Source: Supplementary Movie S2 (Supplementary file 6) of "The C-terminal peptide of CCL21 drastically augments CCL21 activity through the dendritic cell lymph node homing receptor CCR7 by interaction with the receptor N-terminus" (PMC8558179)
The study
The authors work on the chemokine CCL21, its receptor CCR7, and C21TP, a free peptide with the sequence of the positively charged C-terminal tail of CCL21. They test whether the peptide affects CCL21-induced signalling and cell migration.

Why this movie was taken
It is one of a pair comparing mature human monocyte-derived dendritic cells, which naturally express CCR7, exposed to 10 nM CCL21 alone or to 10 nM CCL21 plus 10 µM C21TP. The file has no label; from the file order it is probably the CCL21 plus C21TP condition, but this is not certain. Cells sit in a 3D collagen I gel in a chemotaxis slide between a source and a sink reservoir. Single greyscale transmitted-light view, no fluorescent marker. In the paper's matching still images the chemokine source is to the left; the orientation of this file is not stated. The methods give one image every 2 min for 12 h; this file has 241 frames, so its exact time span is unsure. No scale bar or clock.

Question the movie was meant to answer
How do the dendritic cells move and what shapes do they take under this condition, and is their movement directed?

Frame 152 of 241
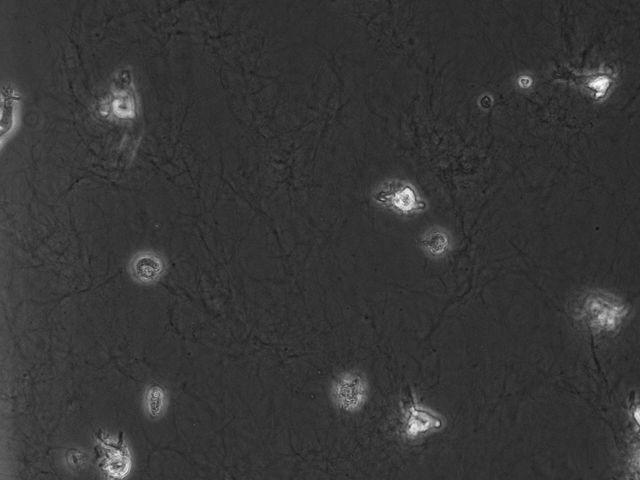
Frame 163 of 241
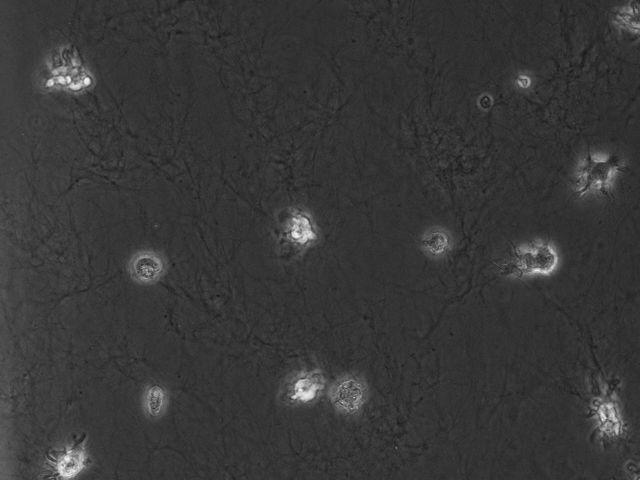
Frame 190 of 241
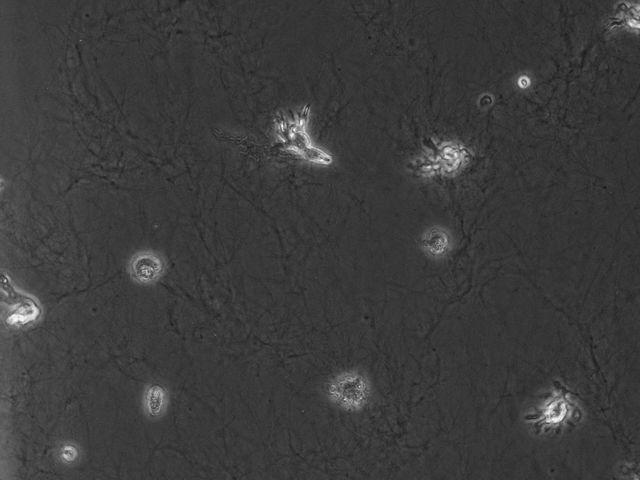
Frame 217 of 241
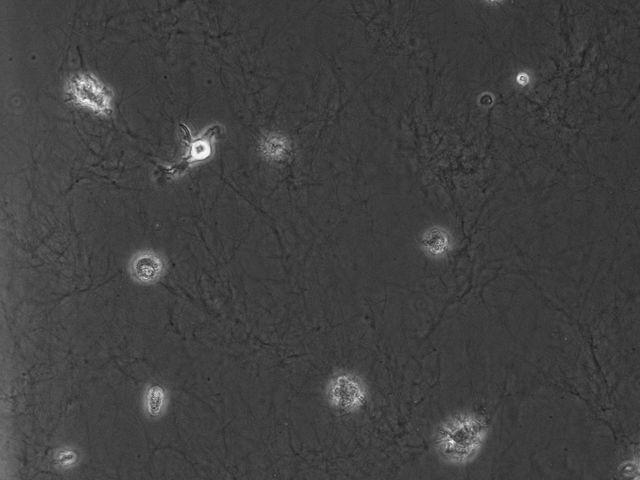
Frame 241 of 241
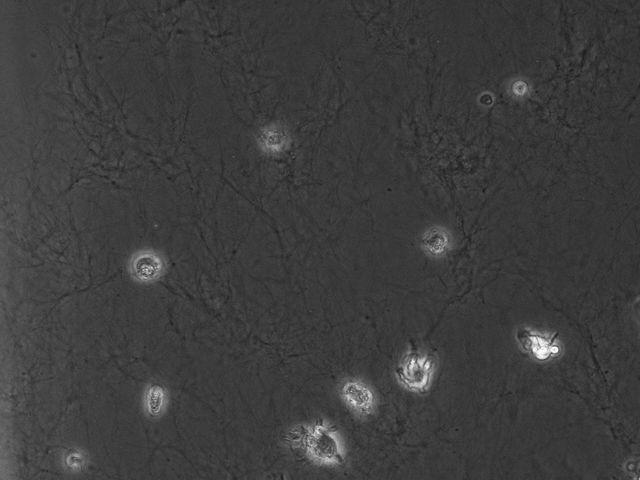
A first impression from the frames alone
A losing arm apparently tears off and persists as a rounded cell fragment. Seen: the cell's body enters its upward fan while a faint left arm remains (frames 190-193). By frame 199 the cell has balled up further up-left, and a grainy, spiky round body lies where the gel looked empty before the arm arrived. It stays in place to frame 241, survives being covered by another cell near frame 206, and shows no travel or new arms. Other work cited in the notes [PMC7265309] reports that dendritic cells failing to retract competing arms can break apart. Inference: this is a shed cytoplast from failed arm coordination under a chemokine cue. It looks nearly as wide as some whole round cells, so a large share of cytoplasm may have been lost while the parent kept migrating. The main rival is a second cell arriving from another depth.

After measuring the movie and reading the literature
Migrating dendritic cell tears off an arm
In one of six long-armed episodes examined closely, a crawling human immune cell failed to pull in an arm, which snapped at a thin thread, rounded up and stayed behind as a body about half the parent's visible area while the parent moved on.

Untested first: with no nuclear or cytoskeletal label and no depth series, I cannot show that the lost piece lacks a nucleus or why the arm broke. What is seen is one event in one cell.

A dendritic cell squeezing through collagen sends arms down several gaps and normally withdraws all but one. The first reader suspected that one cell failed to do so and lost an arm. The pixels bear that out. A single cell, tracked from frame 159 with no other joining it, carries several arms by 182. One is reeled in by 187. A dim left arm remains, continuous with the cell's rear at 190-193. It shortens at 194, ends at 195 in a thin thread with a free end at the old junction, and at 196 is a separate round body. The site had been quiet for 180 frames (grain at most 5.2, then 12-14), which disposes of a cell drifting in from another depth.

The body keeps a steady visible area near 1000 px, about half the parent's just after the break. The parent's own area falls by about a third from its earlier compact state, though the ranges overlap. One part of the first description needs correcting: the body does not quite stay put. It recoils about 14 px, then moves 7.2 px over the last 28 frames, while resident round bodies move less than 1 px. It grows no long arm in the frames viewed.

Tearing is the exception. Of six long-armed episodes examined closely, this one broke; the other five ended, or were proceeding, by retraction. In the probable CCL21-alone movie I first reported nothing. A denser look found a possible smaller case: a long cell's tether thins and vanishes between frames 73 and 74, leaving a small lasting body. Crowding hides that body's origin, and carried cargo is possible. It is not a confirmed repeat, but it removes any ground for tying the event to the peptide.

The source paper describes extended shapes and no breakage. Its Fig. 1E shows a long cell trailing toward a small round body, without comment. The nearest known work is PMC7265309: dendritic cells fragment when microtubules are removed or Lfc is missing. Its path-choice movie legends report ruptures only in perturbed cells, and its pieces are motile. What remains new is a single apparently spontaneous tear in a human cell. Failed retraction of a competing arm is the most economical cause, but it is inferred. Counting tears per long-armed cell, with a nuclear label, with and without C21TP, would settle whether it matters.

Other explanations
1. Second cell arriving from another depth (about 0.02): site empty for 180 frames, and the body condenses out of the arm with a thread to the parent's old rear.
2. Two cells in contact that part, or a cell already binucleate or fused before frame 159 (about 0.03): one cell is tracked from 159 and the arms grow out of it; for, the arm is dimmer and grainier than the body, and the later body resembles a small cell.
3. Cell division (<0.02): no mitotic rounding, unequal products; mature monocyte-derived dendritic cells are generally non-dividing (established knowledge).
4. Release of carried cargo, as at frames 5-14 near (525,130): here the object is the arm itself, shortening and rounding. Cargo does remain a live rival for the small body in the other movie.
5. Light damage or death as the cause of breakage: untested; the body does not visibly disintegrate by 241.

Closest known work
PMC7265309 (opened in passages; Kopf 2020) is nearest: dendritic cells in collagen gels and branched channels fragment when competing protrusions are not retracted, after nocodazole or loss of Lfc (over 25% of Lfc-/- cells in the path-choice assay). Same: dendritic cells, chemokine gradient, competing arms, rupture into pieces. Differs: the two path-choice movie legends report ruptures only in drug-treated or Lfc-/- cells, and the pieces there are called motile; here the cell is human with no cytoskeletal drug or mutation, and the piece only creeps. What is left as new is one apparently spontaneous event.
PMC8836243 (opened): no match for morphology, movie, cytoplast or retract.
Search openings only, not opened: PMC13419584 (neutrophil-derived motile cytoplasts in lung capillaries), PMC3808352 (filamin-A-null neutrophils with uropod retraction defects), PMC5145889 and PMC12771625 (same chemokine system).

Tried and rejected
Darkest-point profile of the bridge: arm contrast no deeper than gel fibres (empty-gel 1% level -12.9), so continuity rests on the images. Parent area at 190-195: arm and halo merge with it. Automatic search for new persistent bodies: the first version gave 45 candidates in the crowded other movie against 7 in the main; a stricter one found the known fragment (264,150) among 8 in the main movie and gave 18 in the other. Seven of the 18 were viewed as montages: mostly resident cells, out-of-focus cells or small beads, plus a small body near (432,274) whose arrival is blurred. (34,263) was inspected separately; the rest were not viewed one by one, so the other movie is not a clean negative. My earlier statement that it showed no tear was too strong. The body near (525,130) in the main movie is cargo. Whether resident round bodies are older fragments is untestable. A resident comparison panel in a check was mis-cropped and not used.

